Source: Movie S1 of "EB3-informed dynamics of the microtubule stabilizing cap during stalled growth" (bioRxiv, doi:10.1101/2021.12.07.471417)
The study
The authors rebuild microtubule dynamics in vitro from purified tubulin, with no cells, on coverslips carrying microfabricated barriers. They study microtubule ends growing freely or in contact with a barrier, with and without the end-binding protein GFP-EB3, and compare them with a simple computer model.

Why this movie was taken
It illustrates the assay with tubulin alone (no EB3). Green is 15 µM HiLyte488-tubulin; magenta marks the GMPCPP-stabilised seeds, attached to the surface through biotin. TIRF microscopy, 28-30°C. The channel lies between two barriers 15 µm apart; the faint vertical lines at left and right probably mark them. Each barrier is 100 nm high SiO2 with a silicon carbide overhang of about 1.5 µm, meant to keep microtubule ends close to the surface. The legend gives a 500 ms interval and 120 times speed; the printed clock (min:sec) runs from 00:00 to 19:12, and many file frames are repeats, so distinct images may be further apart. No scale bar; the stated camera pixel is 107 nm.

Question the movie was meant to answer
How do microtubules behave over time in the channel and at the barriers, and can this be followed by TIRF?

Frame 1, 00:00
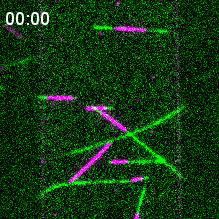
This is microtubule dynamics stripped to its essentials: purified GTP-tubulin adds to surface-anchored GMPCPP seeds, which resist depolymerisation and serve as permanent templates. From other work, plus ends generally grow faster than minus ends. GTP hydrolysis lags behind addition, leaving a stabilising cap at the tip, and when that cap is lost the GDP lattice shrinks rapidly (catastrophe), usually back to the seed, where growth can restart. The experiment asks how a barrier that hinders tubulin addition alters this cycle, here with no EB3 to influence hydrolysis or catastrophe.

Polymerisation was already under way before filming, since most seeds carry HiLyte488-tubulin extensions. Their lengths differ, from short stubs to lattices several micrometres long, as expected if ends nucleate and switch state independently. The uppermost seed bears extensions at both ends, so both ends can elongate, but their similar lengths do not reveal polarity. Several microtubules cross or overlap, making some seed assignments uncertain. Two reach or pass slightly beyond the right barrier line, perhaps entering beneath the overhang. Another curves where it nears the left barrier, possibly bent by growing against it, although a single frame cannot show contact, force, or whether any end is growing, stalled or shrinking.

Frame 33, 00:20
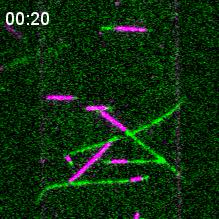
Individual ends are switching state independently, the hallmark of dynamic instability, with no EB3 present. The uppermost microtubule loses its right extension late in the interval, before that tip reaches the barrier, while its left extension shortens early and then holds, suggesting a pause or rescue short of the seed. The left-hand seed loses its stub within the first seconds, and the extension at the bottom persists before vanishing abruptly. These losses fit catastrophe after cap loss, with the GMPCPP seeds surviving, though the bottom one could also have broken or left the TIRF layer.

Meanwhile, the microtubule at the left barrier lengthens and curves more sharply, and the one at the upper right also bends further. This supports the earlier suggestion of growth against a barrier: added tubulin probably turns into buckling and sliding when the tip is blocked, so contact need not stall growth. A small seed with a short extension also appears near the left barrier, probably captured from solution.

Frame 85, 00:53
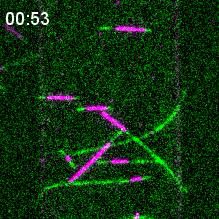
The system is now mostly in growth. Bare GMPCPP ends are re-nucleating at different times, consistent with independent, stochastic restarts: the uppermost seed begins a new stub where it lost its right extension, the left-hand seed sprouts toward its barrier, and the short central seed elongates leftward. The long diagonal seed also shows its own extension, while the small captured seed stays put and grows from both ends.

At the right barrier, the descending microtubule's tip turns and continues beyond the line. The upper one curves more steeply as its middle bows downward, so growth is probably still being converted into bending and sliding, perhaps under the overhang; thermal motion may contribute to the bowing. Without lattice marks, addition at the tip is inferred.

At the left barrier, the microtubule's far end lengthens, then fades late in the interval. This could be the start of shortening or the end tilting out of the TIRF layer; its main shaft remains intact.

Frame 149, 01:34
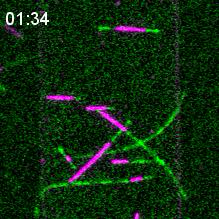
Growth and catastrophe now run side by side, even at opposite ends of one seed. The short central seed loses its leftward extension within about 5 s, between 01:11 and 01:16, and the horizontal seed below loses its left extension by 01:27 while its right one survives. The uppermost seed's right extension adds roughly 1 µm over the whole interval (scaled from the channel width), so shrinkage clearly outpaces growth, as expected once the GTP cap is lost. The long diagonal seed's extension has grown past the neighbouring seed.

The left-hand seed's stub stays near the left barrier for about 30 s, barely lengthening, then vanishes by 01:34. Blocked tubulin addition may have let hydrolysis erode its cap, but a single event cannot separate this from spontaneous catastrophe.

Longer microtubules evade stalling: the lower-left one now runs farther along the barrier, and the descending right one also extends, probably by bending and sliding. The lower-left tip's advance makes its earlier fading more likely a TIRF-depth effect than shortening.

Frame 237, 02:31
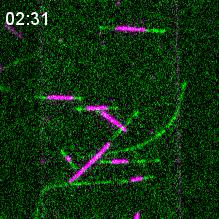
Dynamic instability now shows its full asymmetry, with fast disassembly and slow rebuilding. The descending right microtubule, whose tip lay past the barrier line, undergoes catastrophe and shortens back to its GMPCPP seed by 02:02. It loses nearly 10 µm in under 30 s, at least 20 µm/min, as expected of a GDP lattice peeling once its cap is gone. By contrast, the long diagonal seed's extension gains about 1.4 µm in 57 s. Contact may have hastened this cap loss, but spontaneous catastrophe is equally possible. So the earlier idea that long microtubules evade stalling needs qualifying: bending and sliding do not prevent catastrophe.

That seed end stays bare, while others restart. The left-hand seed sprouts again toward its barrier, and the central and lower horizontal seeds regrow left extensions. The captured seed loses its upper extension by 01:44, then rebuilds part of it.

The surviving upper right microtubule advances along the barrier as its shaft bows further, so addition probably continues there.

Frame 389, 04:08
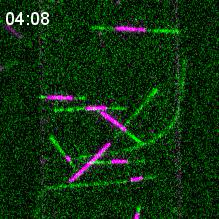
Growth now dominates, and its asymmetry hints at polarity. The central seed's left extension gains about 2.4 µm in 97 s and its right one about 0.9 µm, so its left end is probably the plus end. The long diagonal seed's extension adds about 3 µm. The bare end left by the earlier fast catastrophe restarts by 02:46 and regains over 2 µm; the bottom seed re-nucleates later. Only late does an end inside the channel falter: the lower horizontal seed's right extension begins to shorten at about 04:05, well short of the barrier.

At the barriers, outcomes still differ. The left-hand seed's stub makes little net progress near the barrier, disappears between 03:19 and 03:35, then sprouts again by 04:08. This second loss there fits cap erosion during stalled growth, but remains only suggestive. The upper right microtubule's front advances about 2.5 µm along its barrier. Its dim shaft can be followed back past the diagonal seed, so front growth suffices; neither backward sliding nor rear growth is needed.

The lower-left microtubule's barrier-aligned portion dims but stays detectable, so it is probably still intact, with bleaching or a rise within the TIRF layer lowering its signal. The uppermost right tip has just reached the barrier.

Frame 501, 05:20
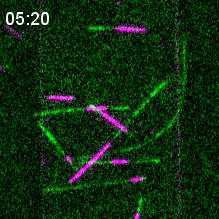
Capped and uncapped ends still coexist, and catastrophes now occur with and without barrier contact. The uppermost seed's right extension crosses the barrier line, makes no clear net growth from about 04:30, then is lost between 04:59 and 05:07: over 4 µm at roughly 35 µm/min, consistent with cap loss after obstructed growth. The left-hand seed also loses both stubs, but only one faced a barrier. Inside the channel, the bottommost horizontal seed loses its short right extension at about 04:40 and the descending seed its extension between 05:07 and 05:20, so contact isn't required.

Shrinkage can also reverse before the seed. The lower horizontal seed's right extension stops shortening with about 2.5 µm left, then regrows nearly 1 µm by 05:00, a rescue within the GDP lattice.

The central seed's left extension gains about 2 µm and passes the left barrier line, while its right one barely grows, supporting the inferred polarity. The captured seed's upper extension also reaches that barrier.

The upper right microtubule's front advances about 2 µm. Its shaft dims toward the rear but remains traceable past the diagonal seed, so fading is likelier than rear disassembly. The lower-left bend persists until 05:12 and is gone by 05:20, probably the start of a catastrophe.

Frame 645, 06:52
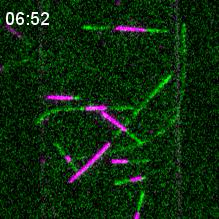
Catastrophe now removes several long extensions while other ends rebuild. The lower-left microtubule, having already lost its barrier bend, disassembles back to its GMPCPP seed between 05:20 and 05:50, losing nearly 10 µm. That seed end re-nucleates by 06:21 and regains nearly 2 µm.

The captured seed's upper extension persists at the left barrier until about 06:47, then loses about 3 µm by 06:52. The left-hand seed's barrier-facing stub also regrows and disappears. Cap erosion during hindered growth fits both. But the lower horizontal seed undergoes catastrophe at both ends within seconds, well inside the channel: its left extension, about 4 µm, shrinks to the seed by 06:39, while its right one loses about 1.5 µm between 06:28 and 06:33 and then holds, a rescue with nearly 2 µm of lattice remaining.

The central seed's left extension instead curves along the barrier, probably buckling as tubulin adds. The uppermost seed's right end and the descending seed's bare end each regain over 2 µm in about a minute. The upper right microtubule's front advances about 2 µm while its faint shaft remains traceable past the diagonal seed, giving no sign of rear disassembly.

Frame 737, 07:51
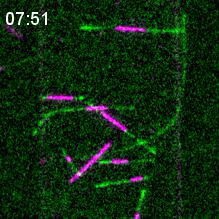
The longest straight extension now loses its cap. The long diagonal seed's microtubule, whose tip sat just short of the right barrier line, holds until 07:12, shortens visibly by 07:20, and is gone back to its intact GMPCPP seed by 07:40. That removes roughly 10 µm in under 30 s, at a similar rate to the earlier full-length catastrophes. Clear barrier contact isn't visible, so hindered growth and spontaneous cap loss both remain possible. The upper right microtubule persists undisturbed, confirming that it is a separate filament.

Elsewhere ends rebuild slowly. The descending seed's extension and the left extension of the horizontal seed nearest the bottom each add about 2 µm in 59 s. The lower horizontal seed's left end re-nucleates by 07:20, and the captured seed's upper end, bare by 07:02, regains about 1 µm.

At the barriers, the uppermost seed's right extension again crosses the line, while the central seed's left tip advances farther along its barrier, supporting continued addition with bending rather than full stalling.

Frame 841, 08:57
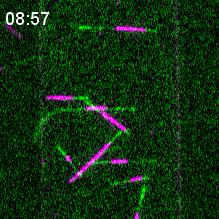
The most heavily bent microtubule finally undergoes catastrophe. The upper right filament still follows its barrier at 08:14. Its front then sweeps back along the barrier, removing nearly 8 µm in about 10 s; the remainder straightens, leaves the barrier, keeps shortening from the same end, and is gone by 08:57. Prolonged bending and sliding therefore delayed cap loss at most. At about 45 µm/min the first phase outpaces earlier disassembly, but the progressive retreat argues against simple breakage; relaxation of the bent shaft may add to it. No seed of its own is left visible, so its anchorage remains unresolved.

The uppermost seed's right tip gives a cleaner stalling example: it stays at the barrier without clear net growth until 08:49, then has lost nearly 3 µm by 08:57, consistent with hydrolysis eroding a poorly replenished cap. The left-hand seed's barrier-facing stub also disappears.

Catastrophe again needs no contact: the descending seed's extension collapses after 08:21, and the left extension of the horizontal seed nearest the bottom is shortening by 08:57, both inside the channel. Meanwhile, the long diagonal seed re-nucleates by 08:24 and adds about 2 µm.

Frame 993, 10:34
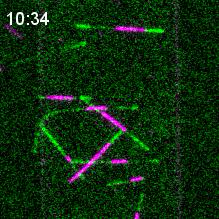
The system has largely turned from catastrophe to regrowth. The uppermost seed's right end finishes shrinking by 09:00, restarts by 09:30 and regains about 2 µm. The bottommost horizontal seed's left extension is likewise lost and rebuilt. The descending seed's extension grows to about 3.5 µm, while the captured seed's upper one adds nearly 3 µm and reaches the left barrier. Catastrophe continues inside the channel: the long diagonal seed loses its extension between 09:30 and 09:46, then rebuilds it. The bottom seed's extension loses only about 1.3 µm after 10:01, suggesting rescue or a pause.

The central seed's left tip advances about 1 µm along its barrier, so obstructed growth persists there through bending.

A microtubule apparently rooted beyond the left barrier becomes visible inside the channel from about 09:33. Its leading end first appears roughly 3 µm past the barrier line, about where the end that had grown up to the barrier's far side by 07:00 would be after steady growth. It therefore probably crossed above the barrier and dropped into the TIRF layer. It then keeps elongating at about 1.5 µm/min, showing that barriers do not confine every filament.

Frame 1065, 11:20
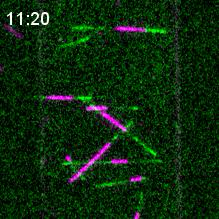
Two microtubules that had been held up at the left barrier now lose their caps one after the other, while ends inside the channel keep growing. The central seed's left extension, which had long evaded stalling by bending along the barrier, loses the barrier-aligned part by 10:42, shortens to a stub by 10:57 and is gone by 11:05. That is roughly 8 µm in about 30 s, while its right extension persists, so the two ends switch independently. Bending again did not prevent catastrophe.

The captured seed's upper extension stays straight with its tip at the barrier, without clear net growth, until 11:05. It then loses over 3 µm in about 8 s and is bare by 11:20. This pause before rapid collapse is what hydrolysis eroding a poorly replenished cap would produce, though spontaneous catastrophe remains possible.

Meanwhile, the extensions of the long diagonal, descending and bottommost horizontal seeds each add about 1–1.5 µm in 46 s. The microtubule rooted beyond the left barrier advances nearly 1 µm, supporting continued growth at its leading end.

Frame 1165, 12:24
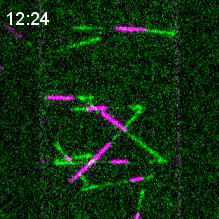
The system is now almost wholly in growth, with no long extension inside the channel clearly undergoing catastrophe. Both ends that had just lost their caps restart from their GMPCPP seeds: the captured seed's upper end by 11:41 and the central seed's left end by 11:51, regaining about 2 and 1.6 µm.

The extensions of the long diagonal, descending and bottommost horizontal seeds each add roughly 1.3–1.8 µm. The bottommost seed's right end adds about 1 µm, so its left is probably the plus end.

The uppermost seed's right extension reaches the barrier at about 12:04–12:14 and deflects slightly, while its left end shows no net growth, suggesting the right is its plus end. The left-hand seed's faint barrier-facing stub disappears again.

The microtubule rooted beyond the left barrier advances another 1.1 µm. A roughly 2 µm filament beside the captured seed appears between 12:04 and 12:14, too fast for growth at these rates; it probably settled into the TIRF layer.

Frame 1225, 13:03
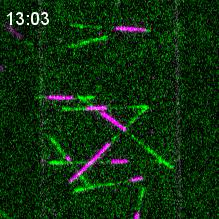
Dynamic instability now gives another clear example of obstructed growth ending in catastrophe. The uppermost seed's right extension holds its tip at the barrier from about 12:14 to at least 12:58 without clear net growth, then loses over 3 µm by 13:03, leaving at most a stub. About 40 µm/min fits a GDP lattice disassembling once stalled addition lets hydrolysis erode the cap. Its deflection evidently did not free the tip.

Away from the barriers, the bottommost horizontal seed loses its short right extension between 12:42 and 12:50, while its left one gains about 0.9 µm: the two ends switch independently, and catastrophe needs no contact. Most other ends keep adding about 0.7–1.1 µm in 39 s, bringing the descending and captured seeds' tips close to opposite barriers. The left-hand seed's barrier-facing stub re-forms.

The filament beside the captured seed is gone by 12:32, supporting a brief visit to the TIRF layer, though rapid disassembly remains possible.

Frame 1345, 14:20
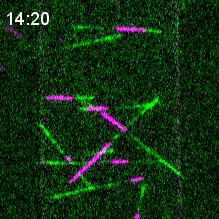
Several growing ends have now reached the barriers, setting up new tests of whether hindered tubulin addition exhausts the GTP cap. The descending seed's extension reaches the right barrier at about 13:41 and then holds without clear net growth or bending for nearly 40 s. The captured seed's upper extension adds about 1.5 µm and meets the left barrier by 14:07. Neither has undergone catastrophe, so contact doesn't trigger immediate cap loss.

By contrast, the central seed's left extension loses nearly 3 µm between 13:28 and 13:41 from about 2 µm short of its barrier, another contact-free catastrophe, and re-nucleates by 14:07. The left-hand seed's barrier-facing stub stays short until 13:54, then is lost by 14:07, repeating its pattern of failed growth there.

Unobstructed ends keep adding tubulin: the bottommost horizontal seed's left extension gains about 2.7 µm in 77 s, the long diagonal seed's about 1.3 µm, and the microtubule rooted beyond the barrier about 1.5 µm. The uppermost seed's right end regrows to about 1.6 µm.

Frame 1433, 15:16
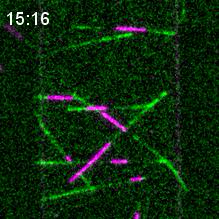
Obstructed growth now shows its other outcome, with two microtubules escaping stalling by bending rather than losing their caps. The descending seed's extension, held at the right barrier for about 40 s, turns along it and advances roughly 2 µm, its tip passing the line. The captured seed's upper extension curves along the left barrier and gains about 1.5 µm. Blocked tips probably slide once growth force buckles the shaft, restoring tubulin addition and the GTP cap. So a pause at a barrier does not commit an end to catastrophe.

Catastrophe still occurs without contact. The left-hand seed's channel-facing extension, over 2 µm long after minutes of slow growth, is lost between 14:35 and 14:40. This leaves visible an oblique filament in line with the descending seed, probably that seed's other growing end. The bottom seed's extension persists until 15:06, then has largely disappeared by 15:16, losing at least 2 µm.

Elsewhere ends keep adding about 0.8–1.6 µm in 56 s. The uppermost seed's right tip and the bottommost horizontal seed's left tip have just reached barriers, and the lower horizontal seed's left tip crosses its line. The left-hand seed's barrier-facing stub re-forms.

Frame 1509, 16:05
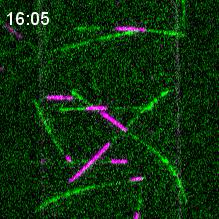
Obstructed growth again has two outcomes: cap loss or escape. The lower horizontal seed's left extension holds its tip at the left barrier, straight and without clear net growth, until 15:57. By 16:05 it has lost about 4 µm, nearly 30 µm/min, as expected if hydrolysis eroded a poorly replenished cap. The captured seed's lower extension disappears in the same 8 s, well inside the channel, while its upper one persists and advances about 1 µm along the barrier. The left-hand seed's barrier-facing stub is gone by 15:31.

Others keep adding tubulin while deflected: the descending and bottommost horizontal seeds' extensions each gain about 1.2 µm and curve more smoothly, probably because growth force buckles their shafts. The uppermost seed's right tip crosses its line. The bottom seed's extension regrows to over 2 µm.

The descending seed's other end creeps past the left-hand seed, gaining only about 0.5 µm. That is far slower than its barrier-aligned end, so the end at the right barrier is probably the plus end.

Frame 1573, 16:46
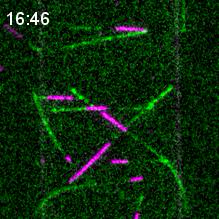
Hindered growth again has two outcomes side by side. The uppermost seed's right extension, whose tip had crossed the right barrier line, shows no clear net growth until 16:38, then loses about 4 µm by 16:46. That is roughly 30 µm/min, as expected if hydrolysis outran poorly replenished tubulin addition and exposed the GDP lattice. This end has now repeatedly reached the barrier and then undergone catastrophe, though a spontaneous loss each time remains possible.

The bottommost horizontal seed's left extension instead bends sharply along the left barrier, and the captured seed's upper one advances about 0.9 µm along it. Growth force probably keeps buckling these shafts, freeing their tips to add tubulin. The long diagonal seed's tip gains little just short of the right barrier, so it may be stalling.

Inside the channel, the central seed's left extension and the leading end of the microtubule rooted beyond the barrier each gain about 1 µm. The left-hand seed's barrier-facing stub faintly re-forms.

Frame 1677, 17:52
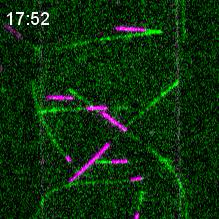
Catastrophe strikes inside the channel while most barrier-contacting ends keep their caps. The central seed's faint right extension crosses the long diagonal microtubule until 17:01, then loses about 3 µm by 17:06, well short of the right barrier. It does not shrink to the seed: nearly 2 µm of dim lattice survives, and brighter new tubulin extends it by about 0.6 µm, a rescue. The same seed's left extension grows 1.3 µm and meets the left barrier by 17:29, again showing independent ends. The uppermost seed's faint left extension also vanishes by 16:56, though loss from the TIRF layer is possible.

The lower horizontal seed's bare left end regains about 2 µm. To the right of the uppermost seed nearly 2 µm of tubulin also appears, but its tip continues, without a break, the advance of the microtubule rooted beyond the left barrier, which had just passed alongside that seed. How much is the seed's own regrowth is therefore uncertain.

The long diagonal seed's tip gains 0.9 µm and contacts the right barrier only around 17:29, so the earlier suggestion of stalling was premature. Like the central seed's left tip, it then shows no clear net growth or catastrophe for about 20 s, so its cap has probably outlasted contact so far.

The captured seed's upper tip advances another 1 µm along its barrier, while the left-hand seed's barrier-facing stub is lost again.

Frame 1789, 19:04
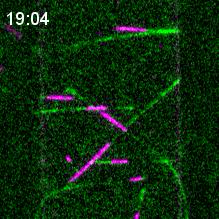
Obstructed ends again divide between catastrophe and survival. The captured seed's upper extension, which had kept growing along the left barrier by bending, still follows it at 18:41. By 18:51 the barrier-aligned part is lost, and by 19:04 the seed is bare: about 9 µm within 23 s, at the usual rate for an uncapped GDP lattice. Bending again only postponed cap loss at most.

The long diagonal seed's extension instead stays straight at the right barrier, with almost no net growth for about 95 s, so a nearly stalled cap can persist, probably renewed by occasional tubulin addition.

The descending and bottommost horizontal seeds' extensions remain bent along their barriers. Their shafts stay faintly visible until 19:01 and dim near the seeds only in the last few seconds, while the barrier-aligned parts persist. Tip disassembly wouldn't do this; a brief rise of the bent shafts within the TIRF layer is likeliest, though breakage is possible.

The tubulin to the right of the uppermost seed now reaches its barrier, about 1.9 µm farther. It is clearly brighter than that seed's earlier single extensions, so the seed's own regrowth and the microtubule rooted beyond the left barrier probably lie side by side; which tip leads is uncertain.

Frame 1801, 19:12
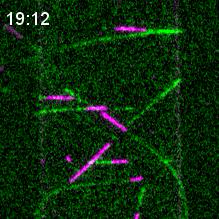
No end clearly undergoes catastrophe in these last 8 s, so the caps at both barriers have survived. The interval mainly settles the earlier fading: the bent shaft of the descending seed's extension is visible again by 19:06, and that of the bottommost horizontal seed's extension can be followed back almost to its seed by 19:12. Tubulin could not rebuild several micrometres in this time, so the shafts were intact and had only risen out of the TIRF layer, through compression or thermal bending; breakage is now unlikely.

The long diagonal seed's extension remains straight at the right barrier, about 100 s after contact. A nearly stalled cap can therefore outlast some bent, still-growing ones, as expected if cap loss is stochastic. The central seed's left tip also persists at its barrier.

The assay thus answers its question: TIRF can follow growth, stalling, bending and catastrophe at barriers, but fading must be distinguished from disassembly over successive frames.

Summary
Purified tubulin adds to GMPCPP seeds, which survive each collapse and template regrowth. A GTP cap, not visible here, is thought to stabilise growing ends, and its loss exposes a GDP lattice that shrinks quickly. Fast ends, probably plus ends, typically grew at about 1–2 µm/min and their slow partners at about 0.1–0.3 µm/min; shrinkage ran at roughly 20–45 µm/min. Ends switched independently, even on one seed: the central seed's right extension collapsed at 17:01–17:06 while its left one kept growing. Most collapses ran back to the seed, but a few were rescued partway, as in the lower horizontal seed's right extension (04:08, 06:33) and the central seed's right one (17:06).

Catastrophes occurred throughout, with regrowth dominating around 04:08 and 12:24. At barriers, some ends stalled and then collapsed; the uppermost seed's right end did so by 05:07, 08:57, 13:03 and 16:46. Others bent and kept growing, including the upper right microtubule (lost 08:14–08:57), the central seed's left extension (lost by 11:05) and the captured seed's upper one (bare by 19:04). Similar collapses happened inside the channel. At 19:12, two bent extensions and the straight diagonal one still held at barriers.

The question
The movie shows clearly that TIRF can follow growth, catastrophe, rescue, regrowth and barrier encounters. Ends in the channel show ordinary dynamic instability. At barriers, they stall, bend and keep growing, or collapse. The 04:08, 10:34 and 15:16 frames show bent extensions; 12:58–13:03 and 16:38–16:46 show collapse after stalling; and 19:12 shows survival.

Whether contact causes catastrophe is answered only partly. Collapses also occur without contact, events are few, and neither the cap nor barrier force is visible. Tracking is imperfect too: shafts dimmed and returned (19:04–19:12), filaments overlapped (beside the uppermost seed after 16:40), and polarity was only inferred.

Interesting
1. Short ends may not escape. The left-hand seed's barrier-facing stub grew at about 1 µm/min, stopped near 1.3 µm and vanished ten times in 19 min, against about two to five losses at other fast ends. Its opposite end grew only 0.1–0.2 µm/min, so the stub is probably a plus end. The force needed to buckle a microtubule falls with the square of its length (PMC5079405), so so short a stub may be too stiff to bend away. Moderate confidence; one seed. Test: polarity-marked seeds at varied barrier distances.

2. Stalled lifetimes differ. The diagonal extension survived about 100 s of straight contact, whereas the uppermost seed's end collapsed repeatedly after roughly 40–85 s near its barrier. This could be chance, or differences in contact geometry or residual addition. Low confidence. Test: measure many stalls with sub-pixel tip tracking, using GFP-EB3 separately to report the cap.

3. Older lattice is dimmer. Fixed stretches of the uppermost seed's right extension lost over a third of their signal between 02:30 and 04:40 while its fresh tip stayed bright, and rescued ends show bright new growth on dim old lattice. Photobleaching probably records lattice age, which could mark rescue sites and distinguish sliding from rear growth. Moderate confidence; height also changes brightness. Test: vary illumination, or use two-colour tubulin pulses with height-resolved imaging.

